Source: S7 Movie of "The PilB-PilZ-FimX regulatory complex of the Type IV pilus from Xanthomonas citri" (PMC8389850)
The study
The authors examine PilB, the ATPase that powers extension of type IV pili (thin surface filaments that bacteria use for twitching, a form of surface movement), and two cytosolic proteins, PilZ and FimX, in the plant pathogen X. citri. They use structural, biochemical and live-cell imaging methods.

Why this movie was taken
It belongs to a set of four fluorescence time-lapses, each following one tagged pilus-related protein (FimX, PilZ, PilB or PilQ) in cells on a surface that allows twitching. Here the chromosomal pilB gene is replaced by an msfGFP-PilB fusion in an otherwise wild-type strain (label: Xac_msfGFP-PilB). Single panel: cells appear in grey (phase contrast), with msfGFP-PilB fluorescence overlaid in green. For time-lapses, cells were spotted on a thin KB-agar slab with 2 mM CaCl2 and grown for 4 to 6 h before imaging. Printed clock (hh:mm) runs from 00:00 to 11:40; 36 frames, so about 20 min apart if evenly spaced. Scale bar 5 µm.

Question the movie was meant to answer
Where is PilB found in cells on a surface, and how does its position relate to cell movement, if at all?

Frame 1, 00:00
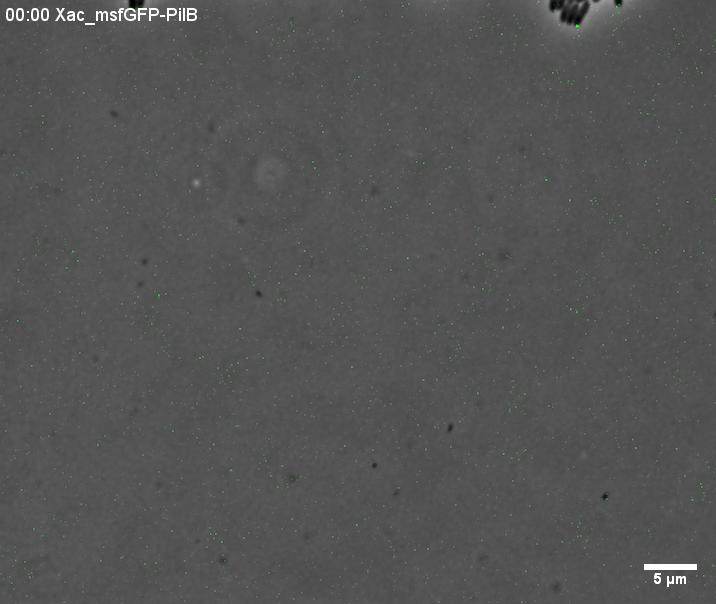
Xanthomonas citri moves over surfaces by twitching: type IV pili extend, attach and are pulled back in, dragging the cell along. PilB is the cytosolic hexameric ATPase that drives extension. It docks at the base of the pilus machine in the inner membrane and powers the addition of pilin subunits, and in related bacteria a separate ATPase, usually PilT, drives retraction. The pilus leaves through the outer-membrane PilQ channel, while PilZ and FimX, a c-di-GMP-binding protein in xanthomonads, act with PilB as regulators. Because msfGFP-PilB replaces the native protein, a bright focus should show where the extension motor gathers, probably at assembled pilus machines. It cannot by itself show that a pilus is being extended. The test is whether foci sit at poles, whether they switch poles, and whether they predict the direction of movement.

At the start, the bacteria are confined to small groups at one border of the field, and the agar ahead is uncolonised. The rods in the larger group lie side by side, as daughters often do after several hours of growth on agar. A small PilB focus sits at the group's outer margin, apparently at a cell tip, and another lies by a neighbouring cell, hinting at polar placement. The scattered specks over bare agar are noise, not PilB. One frame cannot reveal movement.

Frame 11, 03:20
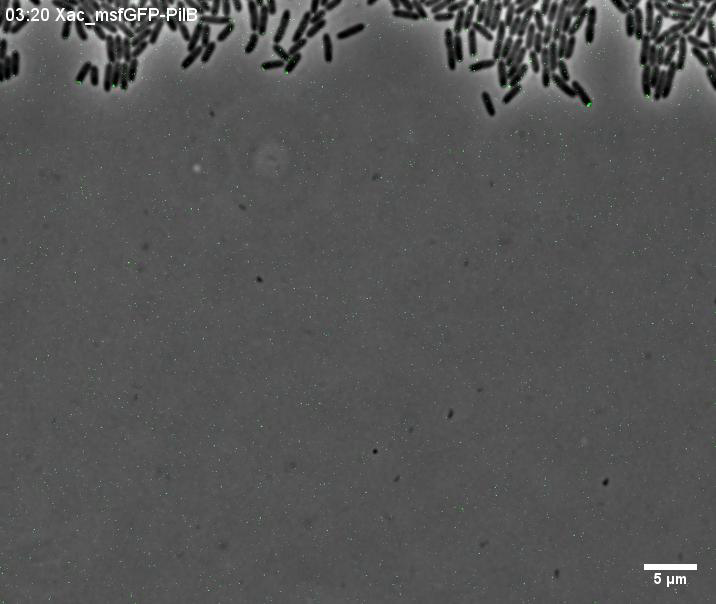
The bacteria are now spreading onto bare agar, and PilB gathers mainly at the outward-facing poles of cells along the edge. The small groups have become an almost continuous front with finger-like rafts of aligned rods, whose furthest reach advanced roughly 10 µm, about 2 µm in the first hour and 3-4 µm per hour afterwards. Growth and division probably supply much of the push. By 03:20, though, a few rods stand apart from the rafts or at new angles, which suggests twitching, since pushing alone would tend to keep neighbours packed.

The tips of the groups carry PilB foci in most frames from 00:40 onward, supporting the earlier hint of polar placement; an isolated pair has bright outer foci at 02:00, and one angled rod now has a bright focus at its outer pole. Extension motors at that pole would let pili reach free surface and haul the cell outward. But a lone rod at the very front shows no clear focus, so PilB accumulation does not mark every advanced cell, or it comes and goes. Twenty-minute sampling cannot show whether a focus precedes a movement.

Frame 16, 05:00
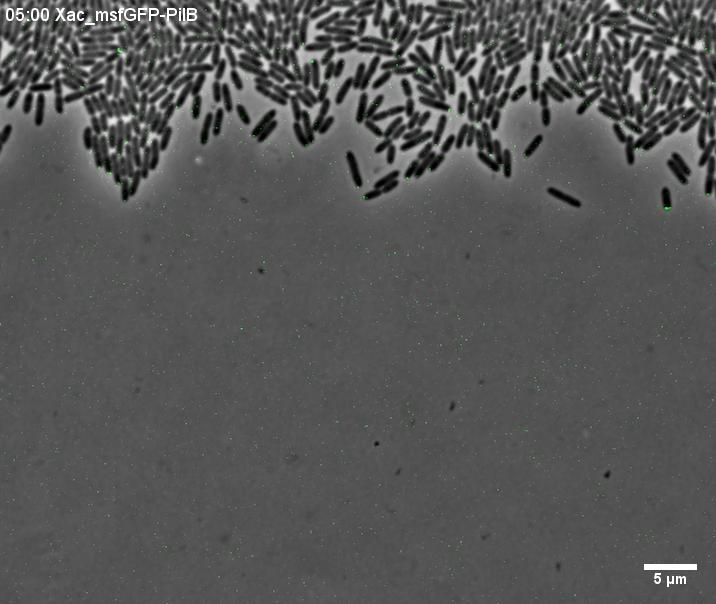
PilB now shows its clearest link with movement: the angled rod with the bright outer focus leaves its raft focus-first. It advances about 5.5-6 µm by 04:00, nearly stalls until 04:40 while it constricts and divides, and by 05:00 a short cell, probably its outer daughter, sits about 5 µm further out with PilB still at the leading pole. Such jumps and pauses, with no neighbours pushing, fit twitching, and a persistent leading-pole focus fits pili being assembled there to pull the cell outward.

The link is loose both ways. Another isolated rod turns and shifts several micrometres between 04:20 and 05:00 with only a faint focus or none, so bright PilB is not needed at every sampled moment; motors may be few, dim or briefly docked. Conversely, a detached rod elsewhere carries a focus at its outer pole, bright by 04:20, yet moves only about 1 µm from 04:00 to 04:40.

Behind these scouts, the aligned raft narrows into a wedge and extends about 11 µm, probably through growth plus pulling by edge cells. PilB foci remain sparse in the packed interior, though one bright spot lies there.

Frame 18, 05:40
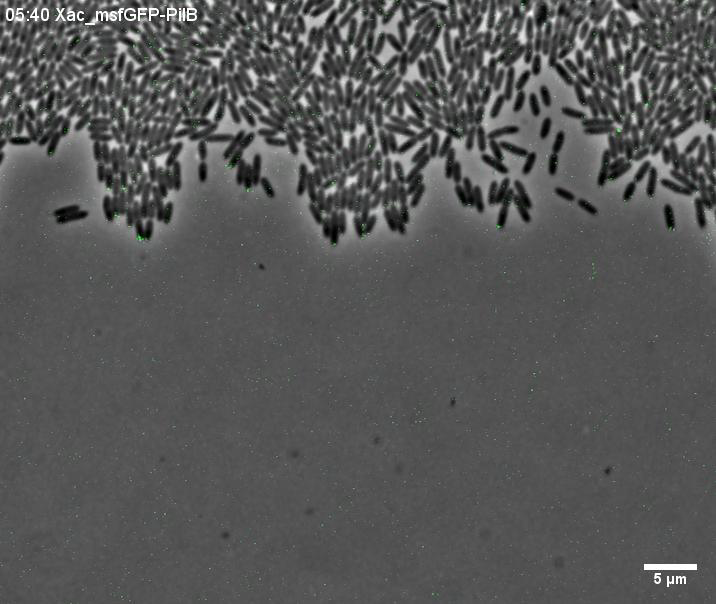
The bacteria are now advancing more as coordinated rafts than as lone scouts. At 05:20 a slanted string of rods, with two bright PilB foci at its tip, already leads the central cells. By 05:40 the lagging raft beside it, whose edge advances about 5.5 µm, and the loose rods between have drawn level and closed up into a finger of parallel rods roughly 10 µm wide, while the most advanced tip gains only about 1-2 µm. So abrupt a catch-up is unlikely from growth alone; twitching probably carries cells forward while side-by-side contact aligns them. The neighbouring raft advances about 4 µm over the whole interval. Both rafts carry PilB foci at the outward poles of tip cells, brightest in the slower one, where pili could reach free agar.

The scout keeps PilB at its outer pole, though dimmer, but gains only about 2 µm, nearly all before 05:20, so a polar focus doesn't guarantee movement; its pili may be failing to attach or retract. Conversely, a pair of rods beside the slower raft, probably the same two cells, shifts about 4 µm sideways by 05:40 without a strong focus. The long isolated rod, also without a clear focus, divides almost in place, showing growth continues without migration.

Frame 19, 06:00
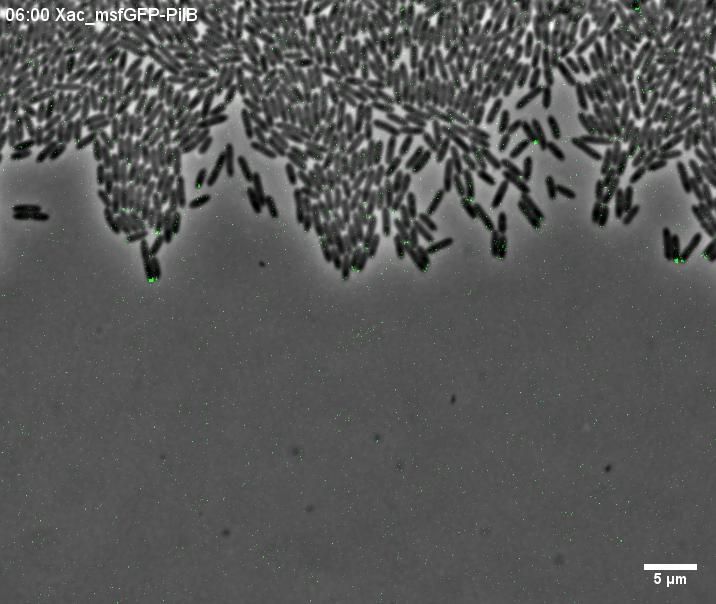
The cells at the raft tips now appear to pull ahead of their neighbours, which growth pressure alone explains poorly. In the raft that was slower before, a leading pair with the brightest PilB signal at its outer poles advances about 4.5 µm and projects almost a full cell length, while the shoulders behind gain only about 1-1.5 µm. That fits pili assembled at these poles gripping free agar, then being retracted to draw the cells forward. The central raft narrows to a point and gains about 3.5 µm, with weaker foci near its tip.

The scout, which had nearly stalled, appears to move again, about 3.5 µm outward, and PilB still marks the leading edge of what is now a small cluster. A stall therefore need not mean the motor has left the pole.

The link remains loose: the sideways-moving pair travels another 4 µm roughly along its long axis without a clear focus, and a bright focus appears behind the front where loose cells' poles meet, so PilB clusters are not exclusive to outermost cells.

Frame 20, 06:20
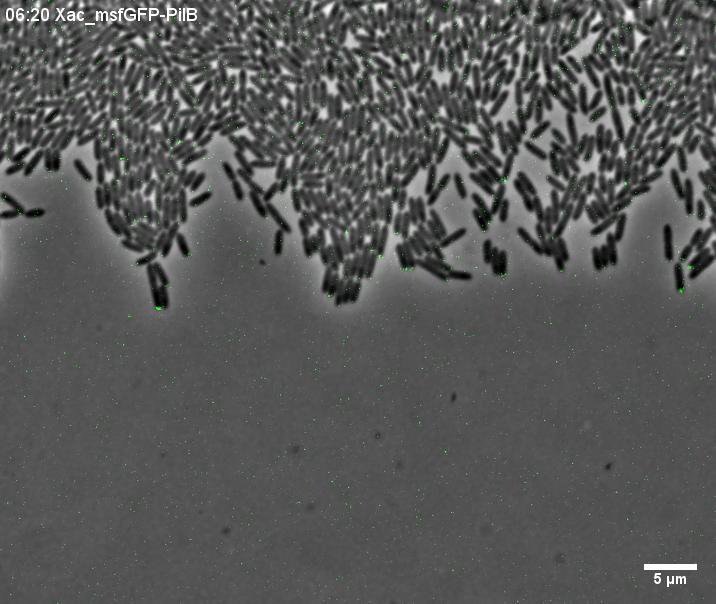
PilB-bearing cells keep pulling ahead of the colony, and one cluster now offers a useful side-by-side comparison. At 06:00 three rods met, two of them with bright PilB at their outer poles. By 06:20 one of these two, probably the middle rod, lies about 3 µm further out with PilB still at its leading pole, while the neighbour without a focus has barely advanced. That fits a motor-loaded pole assembling pili that grip and pull. But the other bright rod seems to have stayed put while its focus faded, so a motor cluster gives a chance of moving rather than a certainty, and 20-minute gaps leave cell identities uncertain.

The bright-tipped pair gains nearly 3 µm and has nearly separated from its raft, so it is probably pulling rather than being pushed. Yet the central raft's blunt tip advances just as far with little visible PilB, so growth pressure, or pili run by motors too few to see, must also suffice.

Behind the front, loose cells rearrange and fill the open pocket. The earlier interior focus is gone, and another appears where different cells' poles meet, suggesting that these clusters move with cells or are short-lived.

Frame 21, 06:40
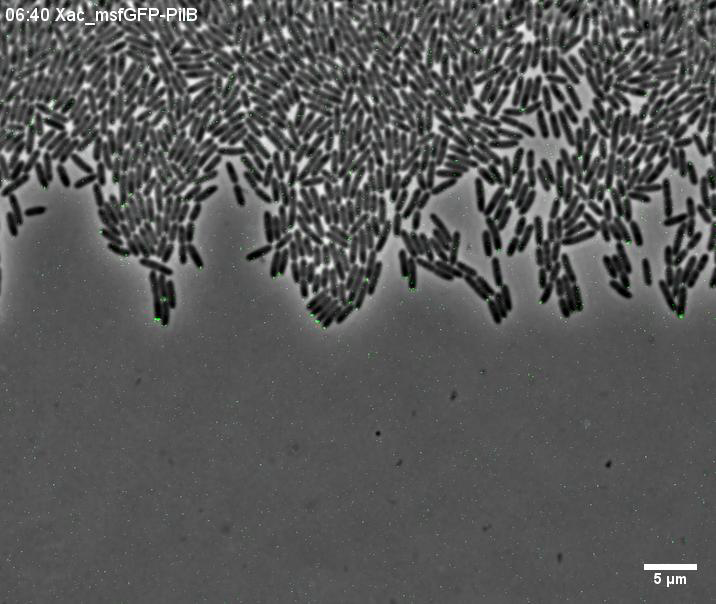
The front is advancing as small groups led by a few cells, with others closing up behind them. On the loose side, a group of rods, probably the isolated trio from 06:20, reaches about 4.5 µm further out. Other rods now join it end to end in a chain back to the colony. Growth cannot readily explain a jump that fast, so twitching probably carries these cells, while contact or pili gripping neighbours may draw followers into line. The trio's tip had PilB at 06:20, but the new tip shows no strong focus, so PilB may have dispersed after the move, or the cells may have swapped places.

The central raft changes the other way: its tip gains about 2 µm and now carries several PilB foci at outward poles where little was visible before. Motor clustering there is therefore changeable. The bright-tipped pair keeps its focus and gains about 1.5 µm, but a third rod now lies alongside, so it is not breaking away. The right-hand leader also keeps polar PilB, advancing about 2.5 µm.

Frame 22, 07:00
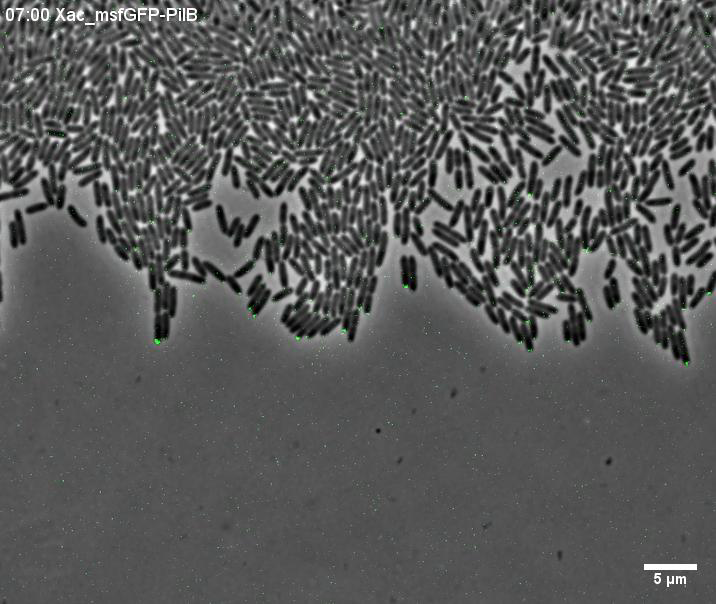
The front is knitting together behind its leaders. The right-hand leader jumps about 4.5 µm, its fastest recent step, with PilB still at its outer pole, and the loose rods behind it close into a tapering raft. That fits pili pulling at the tip while followers align by contact, perhaps gripping neighbours with their own pili.

The end-to-end chain thickens into the flank of a broader raft as cells fill the pocket behind it. Its tip, which had no strong focus at 06:40, now carries PilB and lies about 2.5 µm further out. PilB therefore probably reassembles at leading poles, although a different cell may have taken the tip.

Other cells keep the link loose. A small side-by-side pair keeps its outward PilB focus yet hardly moves, so a docked motor isn't sufficient, whereas a nearby cluster advances about 3 µm with little visible PilB. The bright-tipped group gains about 2 µm. The central raft gains only about 1 µm, and many of its edge rods lie obliquely, which may direct their pull sideways.

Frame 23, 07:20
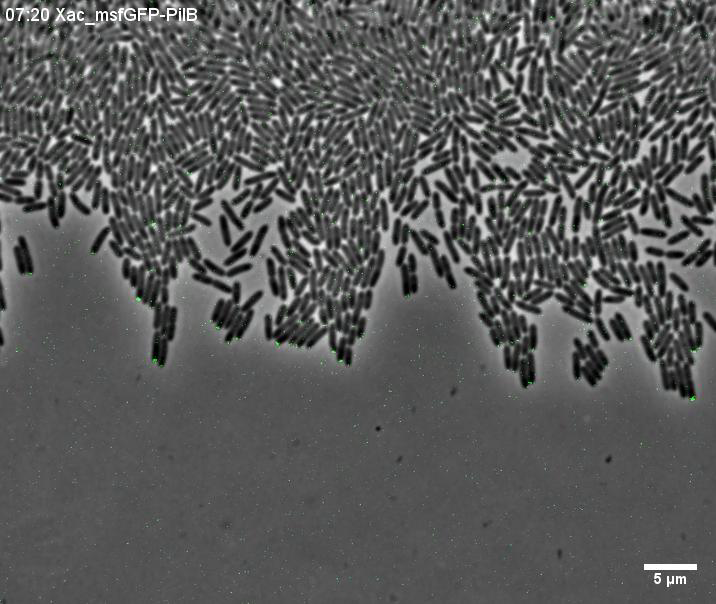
The colony edge is sharpening into narrow fingers, with cells behind them closing ranks. The raft built from the end-to-end chain shows this best: its blunt margin becomes a slim column of parallel rods, and its PilB-marked tip advances about 3.5 µm, while loose rods behind it fill much of the former gaps. Tip cells probably pull by twitching, and division and contact alignment supply and orient the followers.

Focus brightness is a poor guide to speed. The right-hand leader keeps a strong polar focus and gains about 3.5 µm, but the neighbouring cluster with little visible PilB moves about 4 µm as a compact group. The long-lived focus of the bright-tipped group dims, yet those cells still gain about 2 µm. The small pair barely moves, and its focus is now much fainter, so motors may disperse from a pole that isn't moving, though cell turnover or focus could also dim it. New foci on raft shoulders again suggest changeable docking.

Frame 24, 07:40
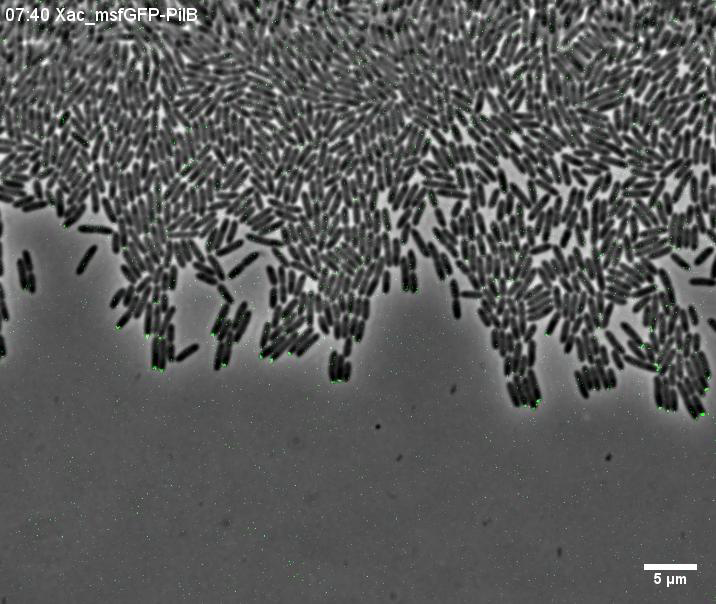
PilB now sits at more leading poles, yet the front is slowing: raft tips gain between about 0.5 and 3 µm, averaging about 2 µm, against 2-4.5 µm in the previous interval. More docked extension motors therefore don't mean faster travel, probably because retraction, grip and friction on the agar also limit it. The leaders are broadening too. The bright-tipped group and the central raft now end in short rows of side-by-side rods with several PilB foci, suggesting that several cells share the pulling.

The cluster with little visible PilB lines up in a row and gains about 1 µm, while followers close the gap to the colony. Among the loose cells beside the right-hand raft, rods now point their poles toward its flank, with bright PilB at those contacts. They probably include the former nearby pair, and their pili may be gripping neighbours, though this isn't visible. Conversely, a detached rod elsewhere shifts about 2 µm outward without a clear focus.

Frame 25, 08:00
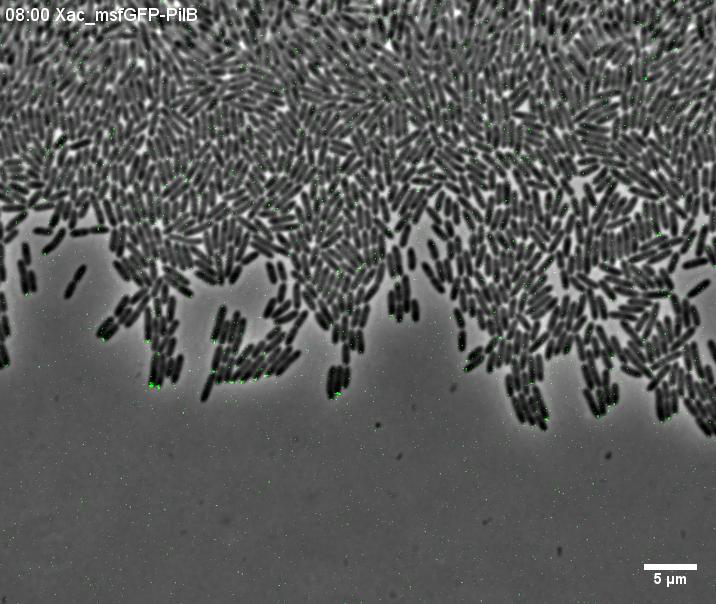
The advance remains modest, but separate groups are now linking sideways. A detached cluster and the slanted row beside it close a gap of a few micrometres and form one raft. Its slanted rods lie parallel, with a line of PilB foci at their outward poles. Twitching probably brought the groups together and contact aligned them, placing many potential pilus sites along one free edge. Yet the rod projecting about 2 µm ahead of this raft has no clear focus.

Most raft tips gain about 1.5-2.5 µm. The formerly PilB-poor row narrows into a point, advances about 2.5 µm and now carries tip foci. The right-hand leader makes a similar gain while its bright focus fades, so motor clustering and displacement remain loosely coupled, as expected if retraction sets the pull.

The bright contacts among loose cells beside the right-hand raft have disappeared as those rods rearrange, suggesting short-lived docking there. A pair now juts from another raft's flank with PilB at an outer pole, suggesting that new leaders can also arise laterally.

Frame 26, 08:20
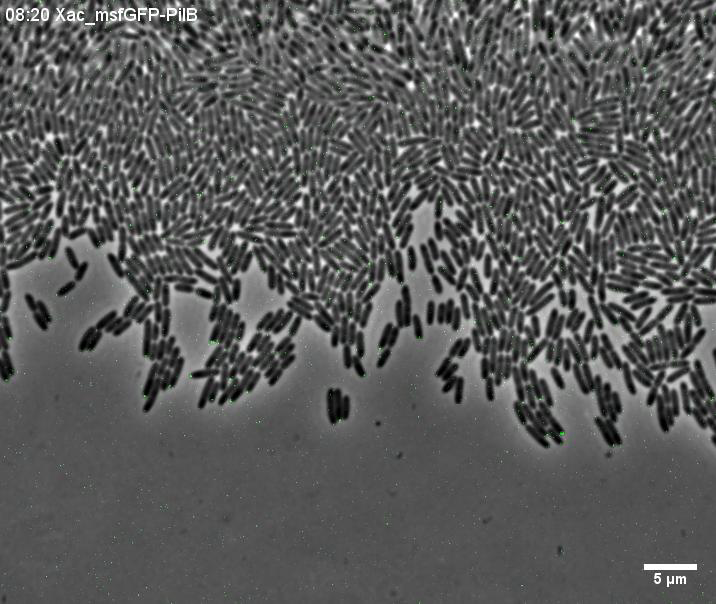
Leading cells are now outrunning their followers. The trio at the tip of the central raft advances about 2 µm and stands free, more than 1 µm ahead of the nearest cells. Growth behind cannot push across that gap, so twitching probably carried it clear, with the three rods still aligned side by side.

PilB is much less concentrated at the front. The trio, the bright-tipped group and the joined raft's slanted row lose their strong foci, yet each gains about 2 µm. One raft to the right keeps a compact bright tip focus, so detection did not fail everywhere, though slight defocus could hide weaker foci. Motors probably disperse and redock within 20 minutes, and motility can outlast or recur between visible clusters.

Slanted cells catch up with the rod that projected ahead of the joined raft, levelling its edge. The lateral pair's outpost becomes a loose string of several rods reaching about 3 µm further, without a strong focus, supporting the idea that side flanks supply new leaders.

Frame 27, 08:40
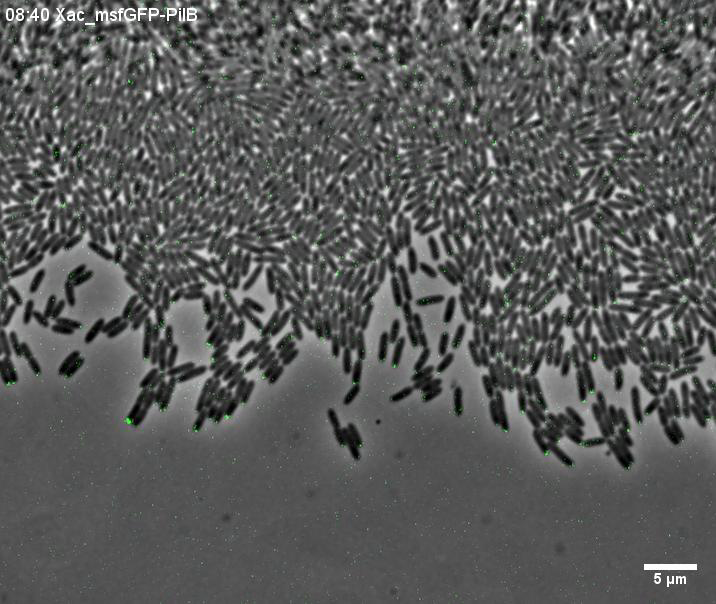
PilB gathers again at several leading poles, which supports rapid dispersal and redocking: the left-hand finger, without a strong focus at 08:20, now has a bright one on its outermost cell, and smaller foci return to the joined raft's edge. These tips gain about 1.5-2.5 µm. The right-hand raft keeps a bright focus, but on a rod about 1.5 µm behind the leading one, probably a rod that had none at 08:20 and has itself advanced only about 1 µm. The leading rod gains about 2.5-3 µm with only a faint focus, so PilB there marks an edge cell that isn't the fastest.

The free trio advances about 3.5 µm without a strong focus, and its rods slide from an even row into a staggered file. Cells pulling at different times, by twitching, would explain this slippage better than pushing from behind.

Loose cells scatter and turn within the side pockets, and the lateral string breaks into separate rods and a small cluster. A rod now bridges two right-hand rafts, so cells also travel across the front.

Far behind, the packed lawn turns mottled, perhaps as crowded cells pile into a second layer, though defocus could look similar.

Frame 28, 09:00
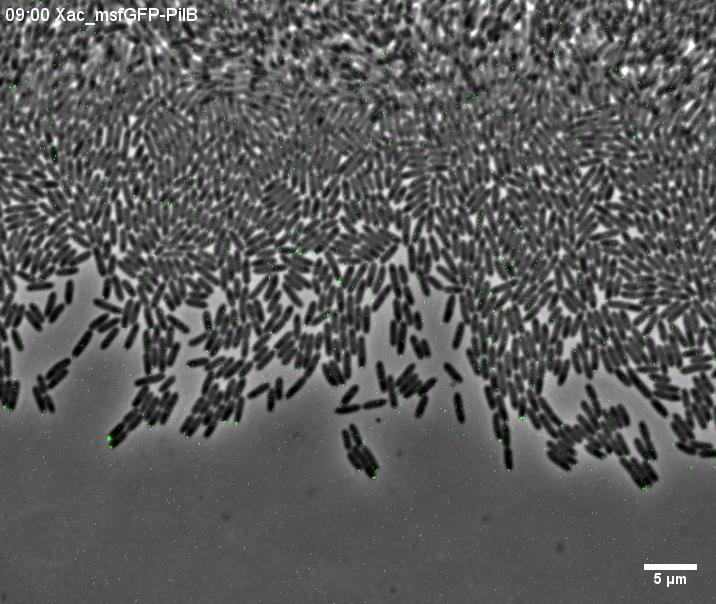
The front is being reshaped by cells pulling in different directions. One right-hand raft draws out into a finger only one or two rods wide, its tip jumping about 3.5-4 µm. Growth pressure should also widen a raft, so twitching at the tip, with followers trailing end to end, fits better. Yet this leading rod carries only faint PilB, while the brighter focus sits on the shoulder beside it, which lags behind. The left-hand finger keeps its bright leading-pole focus and gains about 2.5 µm, as does the free group, now about five rods with PilB back at its foremost pole.

Next to the thin finger, the bridge between two rafts fills into a broad band as rods line up across it. By contrast, the central wedge loses its point: rods there lie sideways, leaving the free group without close followers.

The mottling spreads through the lawn, making piling of crowded cells more likely than a passing focus drift, though not certain.

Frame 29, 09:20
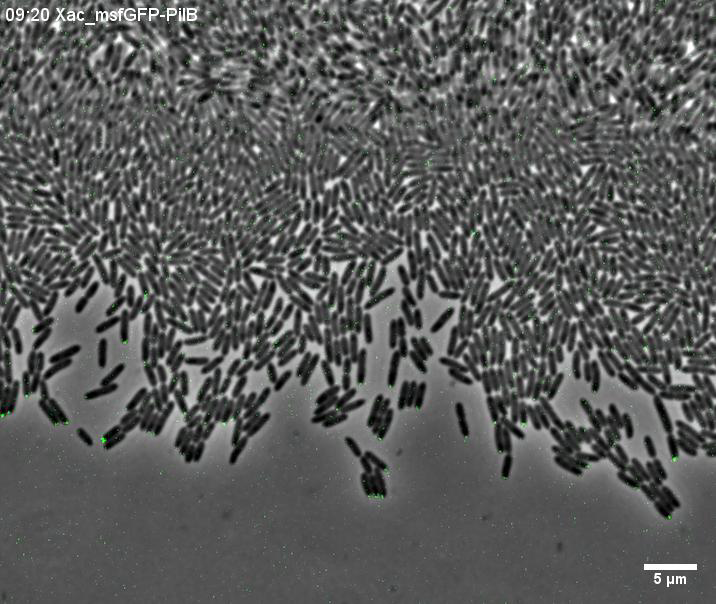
Loose cells behind the front regroup into small travelling packs, which undoes part of the central wedge's disorder. Rods that lay sideways or scattered at 09:00 now form three compact bundles of parallel cells; the two pointing outward carry small PilB foci at their outer poles. Movement this quick implies twitching, with side contact probably aligning the cells.

The free group changes similarly: its front cells swing from a slanted file into a short outward-facing row, with PilB at several poles, and gain about 2 µm. Several cells may now share the pull.

Other leaders diverge. The right-hand leader gains about 3.5 µm with a modest tip focus, while the left-hand finger keeps its strong focus yet barely moves. A lone rod without a clear focus now lies beyond it; its origin is uncertain. The thin finger nearly stalls as followers bunch behind. A rod in the pocket beside the right-hand leader gains a bright outer focus, again suggesting motors can gather within 20 minutes.

